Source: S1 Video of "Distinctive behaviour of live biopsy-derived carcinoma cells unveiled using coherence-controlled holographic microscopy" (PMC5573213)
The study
The authors culture cells from biopsies of human head and neck squamous cell carcinoma and film them live with coherence-controlled holographic microscopy, a label-free quantitative phase method. They compare these cells with the established carcinoma line FaDu.

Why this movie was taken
It records SACR2 cells, grown from tissue fragments of an oral cavity squamous cell carcinoma (male patient, 73 years), with no drug treatment mentioned. There is no fluorescent marker: the pseudo-colour stands for phase converted to dry mass density (pg/µm²). No colour key is printed; light blue appears to be the cell-free background, with dark blue and then green denser. Single panel, probably a 10x objective and a field about 376 µm wide. The printed clock runs from 00:00 h to 23:39 h in the frames seen. It is probably part of the 9th-passage recording (48 h, 8 s intervals), but the caption does not say so, and the movie's frame interval is not stated. Scale bar 50 µm.

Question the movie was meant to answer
How do these cells behave in culture over time, in shape, position, mass and contact with neighbours?

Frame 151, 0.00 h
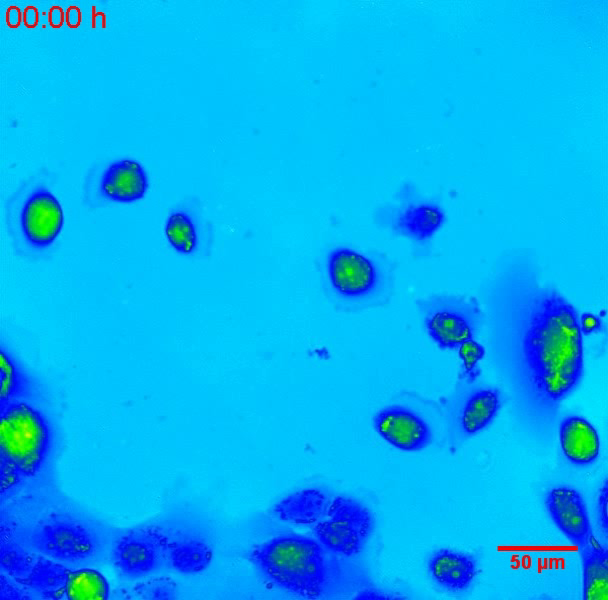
These are human oral squamous carcinoma cells grown out of a tumour biopsy, descendants of a keratinocyte lineage that normally stays bound in a sheet by cadherin junctions and desmosomes. Carcinoma cells often loosen those contacts and crawl, pushing out actin-driven lamellae, gripping the substrate through integrins and pulling the body along. Phase here reports dry mass, mostly protein, per unit area, so a cell that rounds up looks denser without gaining mass. The authors' opening card sets the first test: random migration of individual cells against directional movement of the whole sheet.

At the start the population is mixed. Many cells are solitary, each with a compact, dense body holding the nucleus and a very thin surrounding skirt, often wider on one side, which suggests polarised, possibly migrating cells. Dense spots inside several bodies are probably nucleoli, while peripheral grains may be vesicles or lipid droplets. One much larger cell spreads a broad lamella to one side of its thick body. Other cells sit flattened and touching in groups, so some epithelial-type cohesion probably persists, though junctions are not visible. A few smooth, very dense cells could be entering mitosis or weakly attached, and small, irregular bodies beside one cell are probably remnants of dead cells. Direction of movement cannot yet be judged.

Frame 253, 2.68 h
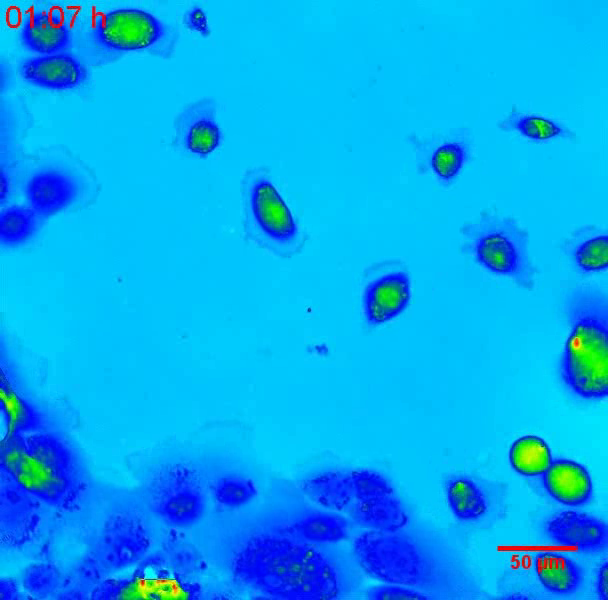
Solitary carcinoma cells crawl quickly on separate, curving paths, while the cohesive group shifts slowly as one body. Followed singly, free cells cover ground at about 1.4–1.9 µm/min and double back to different degrees; cells in the group all move the same way, toward open space, at about 0.3–0.8 µm/min with thin lamellae at the edge. This fits the authors' contrast, although several single cells hold a heading for tens of minutes and so are not strictly random.

One solitary cell divides. It retracts its skirt and rounds within 8 min, probably as mitotic cortical actomyosin stiffens, furrows at 45 min, as expected from a contractile ring, and by 57 min gives two daughters that are respreading. Their lower mass density fits thinning and sharing of mass, not loss. Another cell near the large one rounds by 33 min and stays round, perhaps in mitosis; the dense cell touching it moved in from outside the field and is not a daughter.

The large cell repeatedly retracts and spreads, drawing remnants onto itself. One is pulled in along its lamella and merges with its outline by about 15 min; a second rides at its edge and by 36 min overlies its body as a very dense spot. Engulfment is possible, but the remnant could lie on top.

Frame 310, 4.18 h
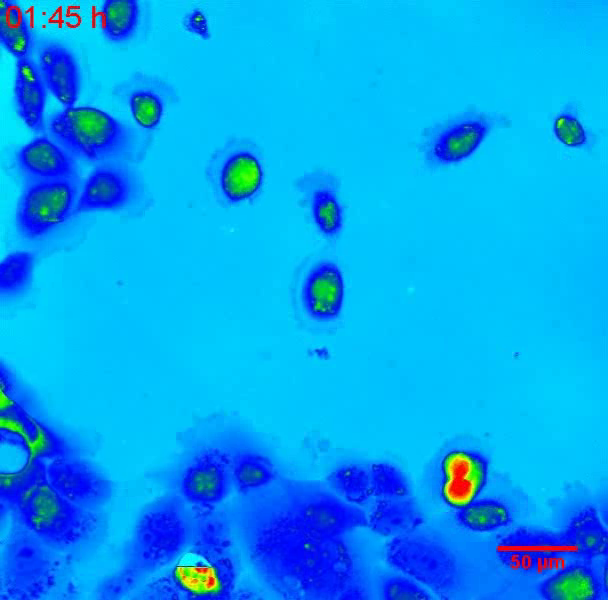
The round carcinoma cell next to the dense one was indeed in mitosis: it is indented by 01:23 and two daughters by 01:24, about 50 min after rounding, as expected of a contractile ring. The daughters stay joined by a thin bridge while their surfaces bulge and bleb until about 01:33, then round up and settle over the dense neighbour. The very dense, two-lobed mass at 01:45 is therefore two sisters overlapping that neighbour, because phase sums through the height.

Elsewhere the cells make and break contacts. Crawling cells converge on the earlier daughters, touching by 01:21; a large dense cell covers roughly 65 µm, rounds up as it squeezes in at 01:39, then flattens among them. Cadherin adhesion may stabilise this cluster, but lasting junctions are not proven. Two other cells touch or nearly touch around 01:26–01:33, then separate, compatible with contact inhibition of locomotion. A small solitary cell travels about 80 µm, near 2 µm/min.

The cohesive group keeps its slow shared advance, about 0.5 µm/min at its edge. The large cell's dense spot projects from its margin at 01:21, weakening the engulfment reading, before the cell leaves view.

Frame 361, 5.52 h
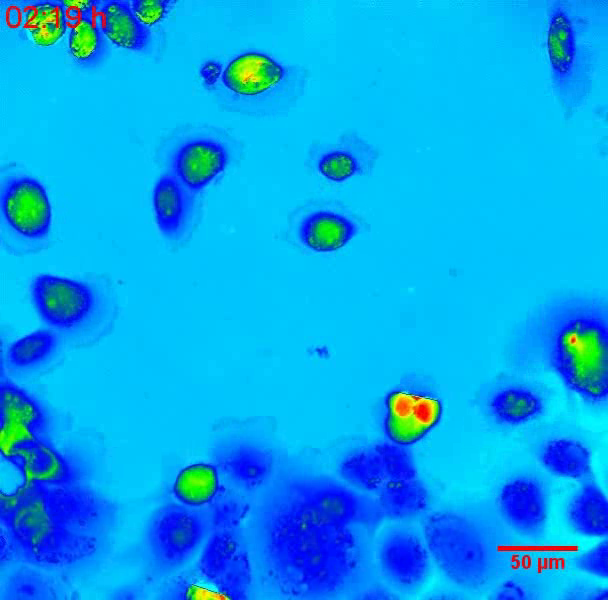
The cluster of single cells proves transient: its carcinoma cells pull apart within about half an hour, so any junctions they formed were weak enough for traction to break. Two of them stay joined by a thin, stretched bridge at 02:09–02:14, probably membrane held by residual adhesion; by 02:19 it is gone and one partner has left view. Another cell crawls out while a solitary neighbour approaches it, and they touch by 02:09 and remain paired. Contact therefore does not always end in repulsion.

In the cohesive group, a flat edge cell contracts into a smooth, dense ball between 02:02 and 02:09 and stays round, a good candidate for mitotic entry, although no furrow has formed.

The two daughters born at 01:24 are carried about 50 µm by the cell they settled on. They first lie end to end, then side by side across its leading part, still round and very dense where they overlap it. Nearly an hour after division they have not spread, so they have probably not gained firm integrin adhesion to the substrate while perched on another cell. Projected phase cannot exclude partial enclosure, but their known origin makes cell-in-cell invasion unnecessary. What is probably the large cell re-enters late on, its dense spot still in place.

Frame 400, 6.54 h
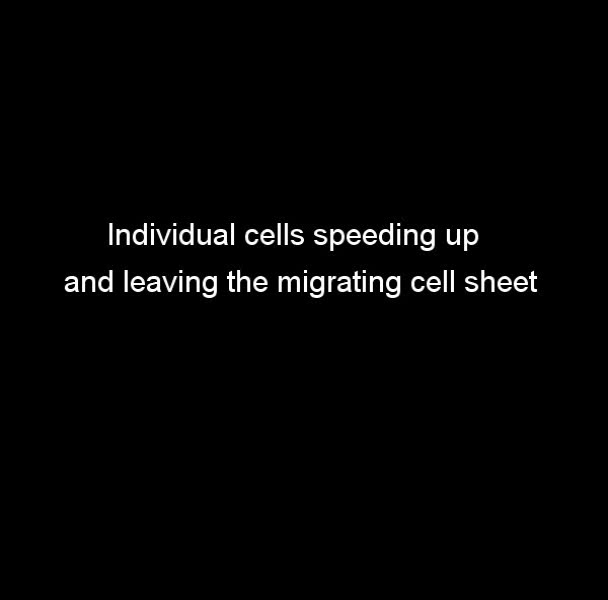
The round cell in the cohesive group was indeed in mitosis: it stays smooth until about 02:31, elongates by 02:33 and has split into two small, dense daughters by 02:37, about half an hour after rounding. They are still round and just separated at 02:41, so division proceeds within the group.

The two carried sisters slide off their carrier between 02:29 and 02:36, leaving an intact, rounded cell beside them. They then stack on each other, which explains the single very dense spot, and remain unspread about 80 min after their birth. Their release shows they were on its surface rather than engulfed. The first pair of daughters had begun to respread within about 10 min, so lack of substrate contact probably delayed these.

Above, a large dense cell leaves its remnant behind and covers roughly 35 µm in 8 min, about 4 µm/min. It then stalls beside the stable pair and shifts back, compatible with contact slowing its leading edge.

The authors' title card now proposes that individual cells accelerate and leave a migrating sheet, a claim the next frames must test.

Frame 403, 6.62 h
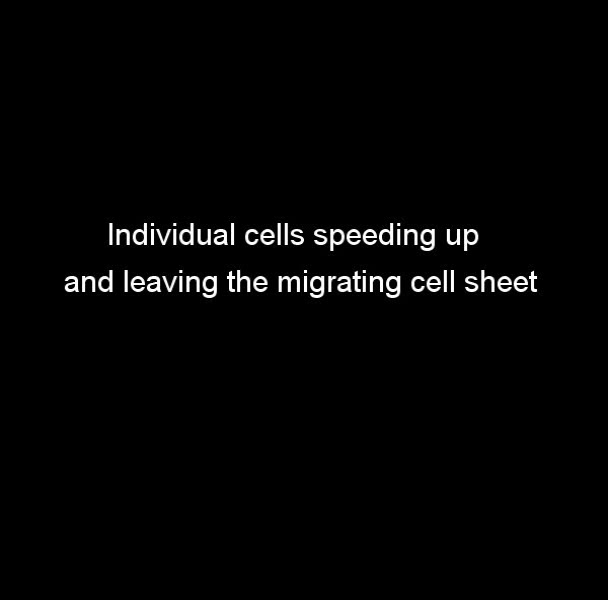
No cells are visible in this interval: the authors' title card is still up, so it adds no evidence about the carcinoma cells, and the elapsed label time should not be read as a pause in their behaviour.

The card's claim does set a useful test. If cells detach from a moving sheet, an edge cell should extend a lamella into free space, stretch and lose its last contact with followers, then travel faster than it did while attached. In other epithelia, such release can follow weakened cadherin adhesion or traction that exceeds junction strength, and freed cells often speed up because neighbours no longer restrain them. The short-lived contacts seen earlier make this plausible here, but the cohesive group had so far stayed together, and neither detachment from a sheet nor acceleration on leaving one has yet been shown.

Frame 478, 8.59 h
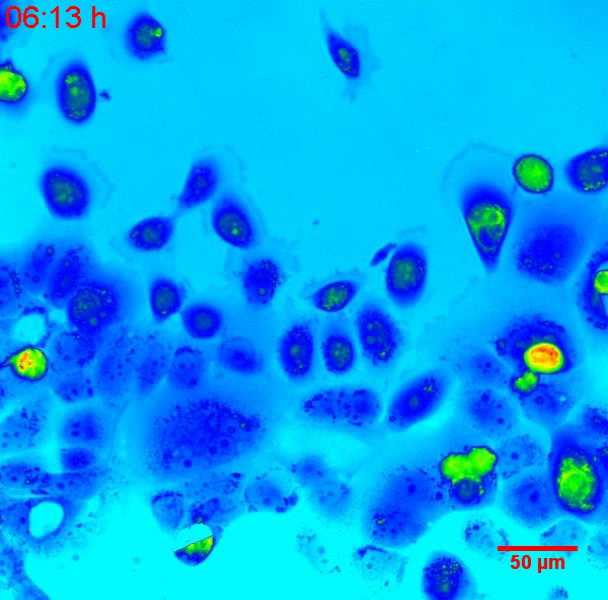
The carcinoma cells now form a broad sheet whose front breaks up into single cells, but one frame cannot show that they detached from it or sped up. The printed clock has jumped to 06:13, and I cannot match individuals to the earlier field.

Behind the front, cells are flat and closely apposed, including one very large cell, possibly polyploid. Ahead, compact cells stand separately, several with thin lamellae facing free space. Such free-edge polarity is typically Rac- and actin-driven. Near the right, a cell with a wide fan and tapered rear looks polarised for crawling away from the sheet.

Two cells ahead of the sheet share a thin bridge, probably a stretched adhesion or a post-mitotic tether. A smooth, dense, round cell at upper right may be in mitosis or weakly attached. The sheet's low density reflects flattening, but the background also falls there, so mass comparisons are unsafe; the empty-looking rounds and sharply cut cell are probably phase-unwrapping errors.

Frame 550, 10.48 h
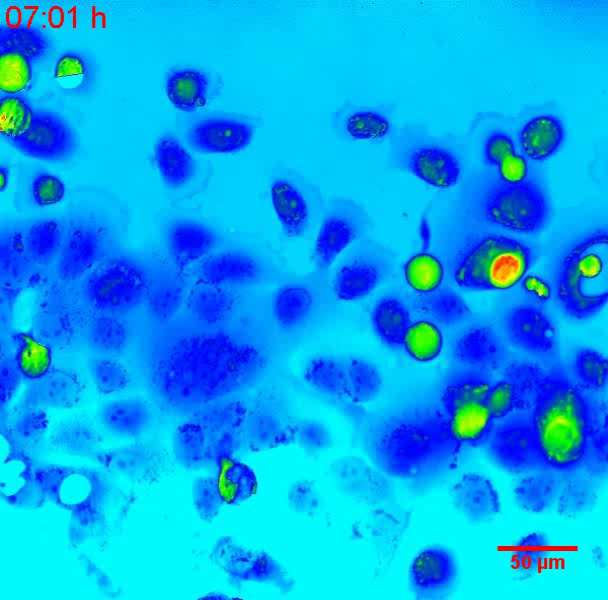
The sheet advances into free space while one cell breaks out of its front row and speeds up, which directly supports the authors' claim. The large, probably polyploid cell is carried about 44 µm forward in 48 min (0.9 µm/min), while some rear cells barely move, so this is not simple drift. Of three neighbours lying side by side at the front, their lamellae meeting along straight borders, two keep roughly to its pace or slower. The third moves at about 1 µm/min until 06:18, then at 2.5–3.5 µm/min as it squeezes between two cells ahead of it, and at about 4 µm/min once it reaches free space by 06:45, as expected if fewer contacts restrain its lamella. A thin, spindle-shaped fragment trails from its rear toward a rounded neighbour and is then left behind. The borders show contact, but mature junctions are not resolved.

The fan-shaped cell runs at 4–5 µm/min throughout, passing a round cell before leaving view: sustained polarity rather than acceleration. The tethered pair's bridge stretches to 06:29 and is gone by 06:53.

That round cell was in mitosis: it elongates by 06:45 and is two daughters by 06:48. Two more cells near the front round up, by 06:45 and 07:01, probably for division too.

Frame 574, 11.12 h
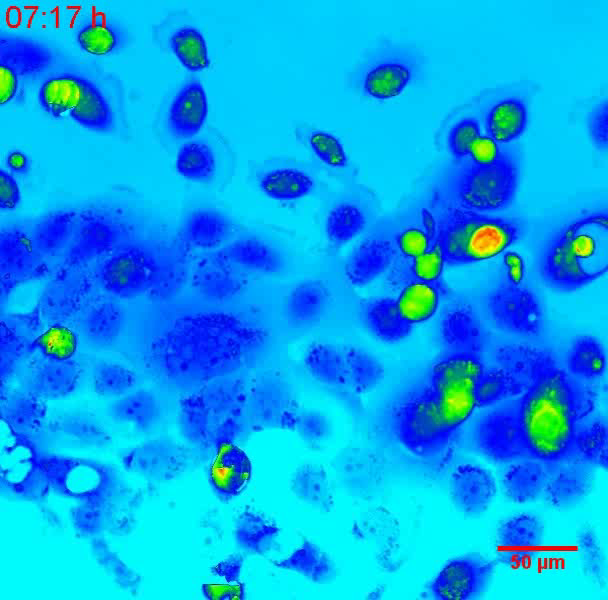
Division continues inside the front while the sheet keeps advancing, so mitotic cells need not leave it. One of the two rounded carcinoma cells elongates at 07:03, is deeply pinched by 07:06 and forms two compact daughters by 07:09, confirming mitosis. Such speed fits anaphase elongation followed by contractile-ring ingression. The daughters still abut at 07:17, before respreading. The second round cell remains undivided beside them, possibly in mitosis.

The large sheet cell again moves forward at about 0.9 µm/min. The cell that broke out of the front row covers a further 60 µm or so ahead of it, at about 4 µm/min, so its gain in speed outlasts its escape and is not a brief burst while squeezing through. This is one cell, and reduced contact is only the likeliest reason. A nearby solitary cell drifts sideways, then turns back toward the sheet after the runner approaches: contact inhibition is possible, but touching is unclear.

Beside the front, another cell persistently encloses a dense body within a low-density space, suggesting a cell-in-cell or phagocytic vacuole; projection cannot prove internalisation.

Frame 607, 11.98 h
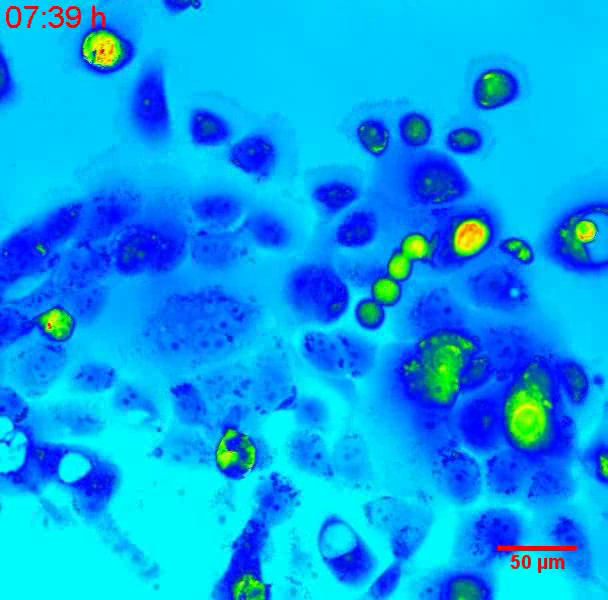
The second rounded carcinoma cell also proves mitotic: it is still round at 07:21, pinched at 07:25, and two daughters by 07:29. Those daughters briefly stretch about 34 µm apart between centres, with tapered tips facing, then return to about 19 µm and round again by 07:33–07:35. A persistent intercellular bridge, not resolved here, could pull them back as poleward traction fades. With the earlier pair they form a chain of four, still not respread at 07:39, while the flat neighbour that touched the mother cell crawls away.

The sheet advances at about 0.7 µm/min. At its front a three-cell cluster loosens: one cell loses contact between 07:29 and 07:33 and moves off at little more than 1 µm/min, without clear acceleration. The two left behind are the sisters born about 06:47, and they part by 07:39. One of them had spread by about 07:00, whereas the other stayed round and dense for some 50 min and flattens only as they separate. Sisters can therefore re-adhere at very different times, perhaps because the round one was perched on its neighbours.

Two solitary cells ahead approach by 07:21, then diverge, compatible with contact inhibition if their thin lamellae touched. The enclosed dense body remains in place.

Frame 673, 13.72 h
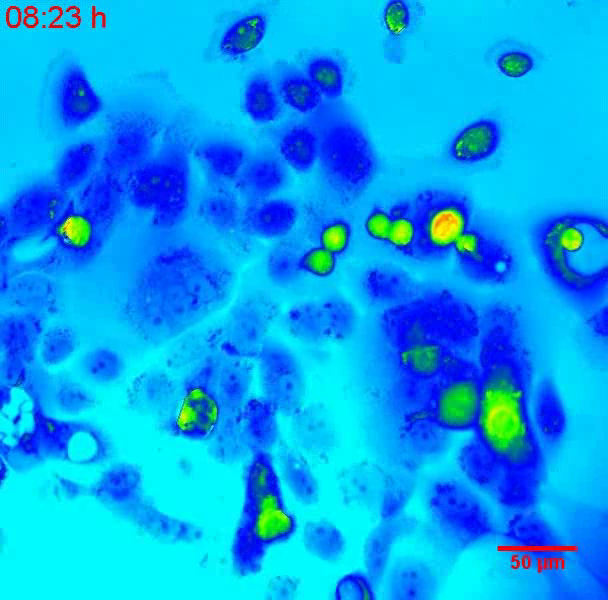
The front carcinoma cells keep separating and regrouping: two run ahead at roughly 2–2.5 µm/min while the large sheet cell advances only about 0.6 µm/min. The runners are faster than the sheet, but neither clearly speeds up during its escape. Three other front cells converge into a new row by 08:23, just ahead of a broad cell that crawls about 55 µm and retracts its pointed tail after 08:09, probably as rear adhesions release. Loose, exchangeable contacts fit this better than stable junctions.

Further ahead, the late-spreading sister of the 06:47 division catches up with the former neighbour that had left it about 07:33. They touch by about 08:03 and part by 08:11. The smaller sister continues away while the larger cell reverses about 40 µm toward the sheet, a good candidate for contact inhibition of locomotion.

The chain of four daughters opens into two pairs, probably sisters still held together. All remain round nearly an hour or more after division, so respreading is much slower than in the first division. Behind the front, a flat cell becomes smooth, round and dense between about 08:02 and 08:15, perhaps entering mitosis, though no furrow is visible.

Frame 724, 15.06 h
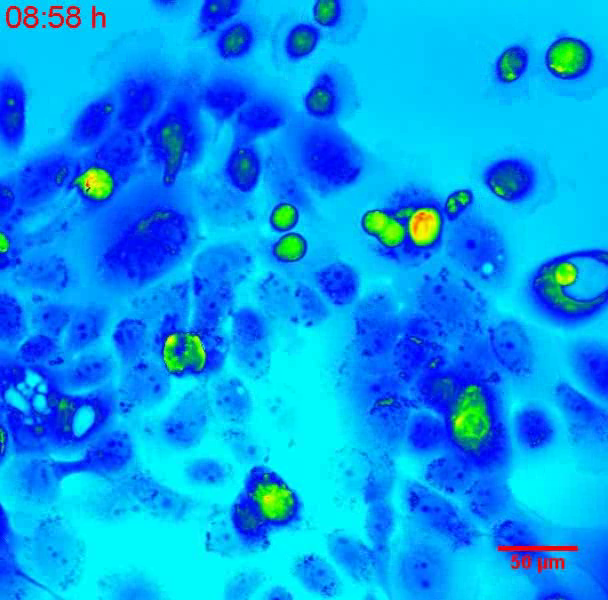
The rounded cell behind the front was in mitosis, so division is also happening within the sheet. It has split into two well-separated daughters by 08:29. The lower one flattens by about 08:46 and the upper one by 08:58, their density falling as they spread into thin, adherent cells. The chain-derived pairs are still round about 1.5 h or more after division. Slow respreading is therefore not general here; weaker integrin adhesion or stress in those daughters is possible. One of those pairs moves about 25 µm roughly with the sheet, so it may be carried passively.

The three-cell row opens. Its apparent leader runs ahead at about 2.5–3 µm/min, while the others make 0.8–1.5 and the large sheet cell about 0.9. This supports separation of faster cells, but the leader's pace is fairly steady, so acceleration on release remains unshown.

The larger solitary cell moves back to the sheet, touches a dense fragment by 08:46 and then retreats. The fragment shifts about 15 µm toward it, probably tugged by its lamella, and is left behind.

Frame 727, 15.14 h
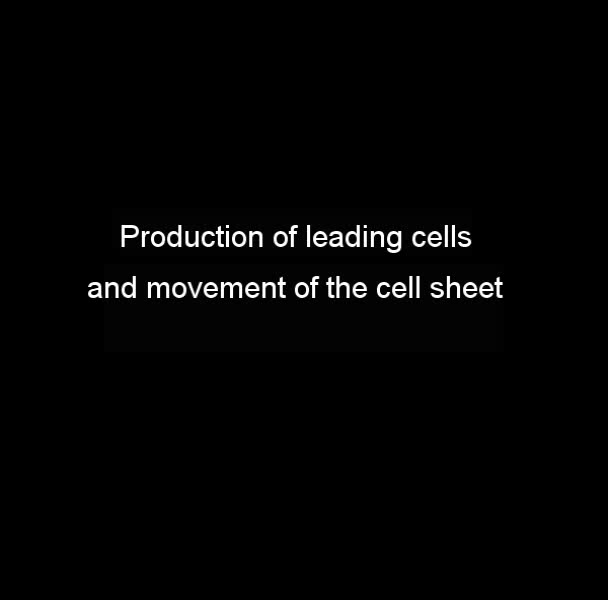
No carcinoma cells are visible here: the authors' title card, proposing "production of leading cells and movement of the cell sheet", adds no evidence about behaviour. The section it closes showed cells separating at the front and outrunning the sheet, and one cell that quickened from about 1 to 4 µm/min as it broke out of the front row; the other runners showed no clear change of pace.

The new claim differs, because a leader stays coupled to the cells it guides. In other epithelia, leader cells at a free edge build large Rac-driven lamellae and strong integrin adhesions, and pull followers through cadherin junctions linked to actomyosin; stress built up by the followers can also decide which edge cell becomes a leader (PMC6110746). A leader here should therefore arise from an edge cell, keep contact behind and advance with its followers in the same direction. A runner that simply breaks away would not qualify, nor would a sheet pushed forward by crowding or division behind it. The loose, short-lived contacts seen so far make sustained coupling the point to check.

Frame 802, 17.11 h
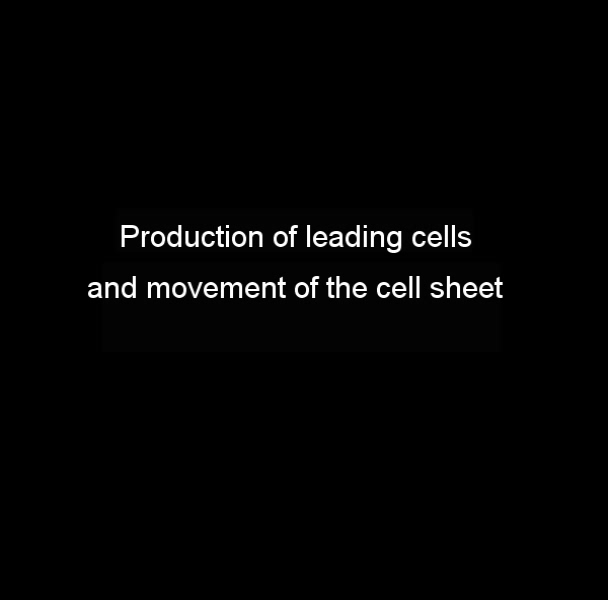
The carcinoma cells remain out of view because the same title card is still up, so this interval says nothing about how they moved, divided or held together. The roughly two hours in the labels are not a pause in the culture, and the leader-cell claim is exactly as untested as before.

When cells return, the printed clock should be read first: at the previous card it jumped by more than three hours and individuals could no longer be matched. If that happens again, a cell already sitting at the front with a broad lamella would show only that a leader-like shape exists, not that the sheet produced it. Showing production would need an edge cell to change from follower-like to leader-like on screen, with its rear contacts kept as the cells behind it advance.

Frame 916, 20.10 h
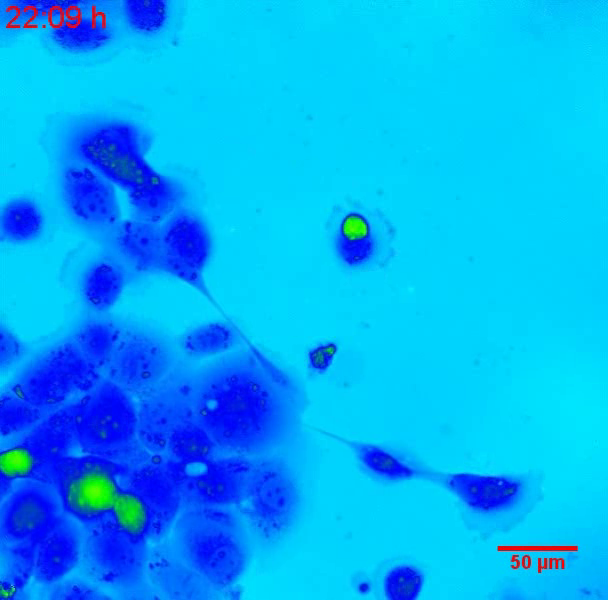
The carcinoma cells show the shape expected of leaders with followers, but their traction is not moving the sheet. The printed clock has jumped to 20:53, so where these cells came from is unseen.

To one side of the sheet, a front cell with a broad lamella travels about 60 µm by 22:09 (0.9 µm/min), while the cell joined behind it shifts only about 10 µm. Their junction draws out into a narrow bridge. The follower's broad web shrinks to a fine process reaching the sheet, and its tether to a third cell snaps by 21:12, so traction here breaks links more readily than it moves cells. A nearby cluster shifts sideways together, its densest cell by about 55 µm. Its rear cell's thick process, anchored at the sheet's corner, thins to a strand without breaking; residual cadherin contacts or an unreleased integrin-bound tail could hold it. The sheet edge barely moves.

Division continues around it. A cell just outside the edge splits by 20:58; one daughter settles at the sheet and the other crawls to the cluster. A solitary round cell pinches into two lobes by 20:58, probably another division: one lobe spreads beneath, while the other stays a dense sphere riding on it. Within the sheet a round cell divides between 21:31 and 21:43.

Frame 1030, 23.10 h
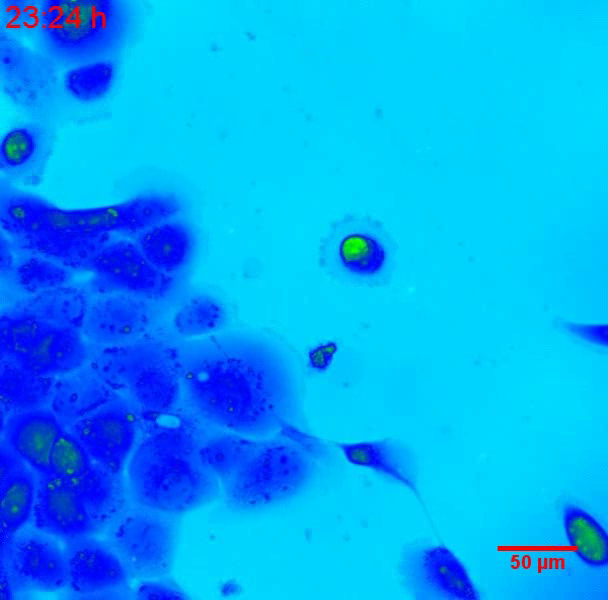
The carcinoma sheet now streams coherently, but away from its apparent leader. While the large corner cell shifts only about 10 µm, sheet cells behind and below it travel roughly 45–50 µm (0.6–0.7 µm/min) up toward the separate cluster, which moves down to meet them. By about 23:00 they have joined, probably by lamellar crawling and new cadherin contacts. The cluster's strand to the corner has snapped by 22:22, so that tether did not last and did not pull the two groups together.

The front cell meets a newcomer around 22:47–23:00, then turns back with its lamella facing away while the newcomer leaves the other way: a strong candidate for contact inhibition. Its bridge thins to a thread, yet the follower moves about 15 µm back toward the sheet. The follower's rear link to the sheet is lost by about 22:14, and the two are rejoined when a corner process and a fine process from the follower meet by about 23:12. A shared link is therefore not evidence of leader traction.

Dense round cells inside the sheet, including recent daughters, flatten and lose density, mostly by about 22:50. The dense sphere now overlaps the solitary cell's body; stacking of an unspread sister on a spread one is likelier than engulfment, which is unproven.

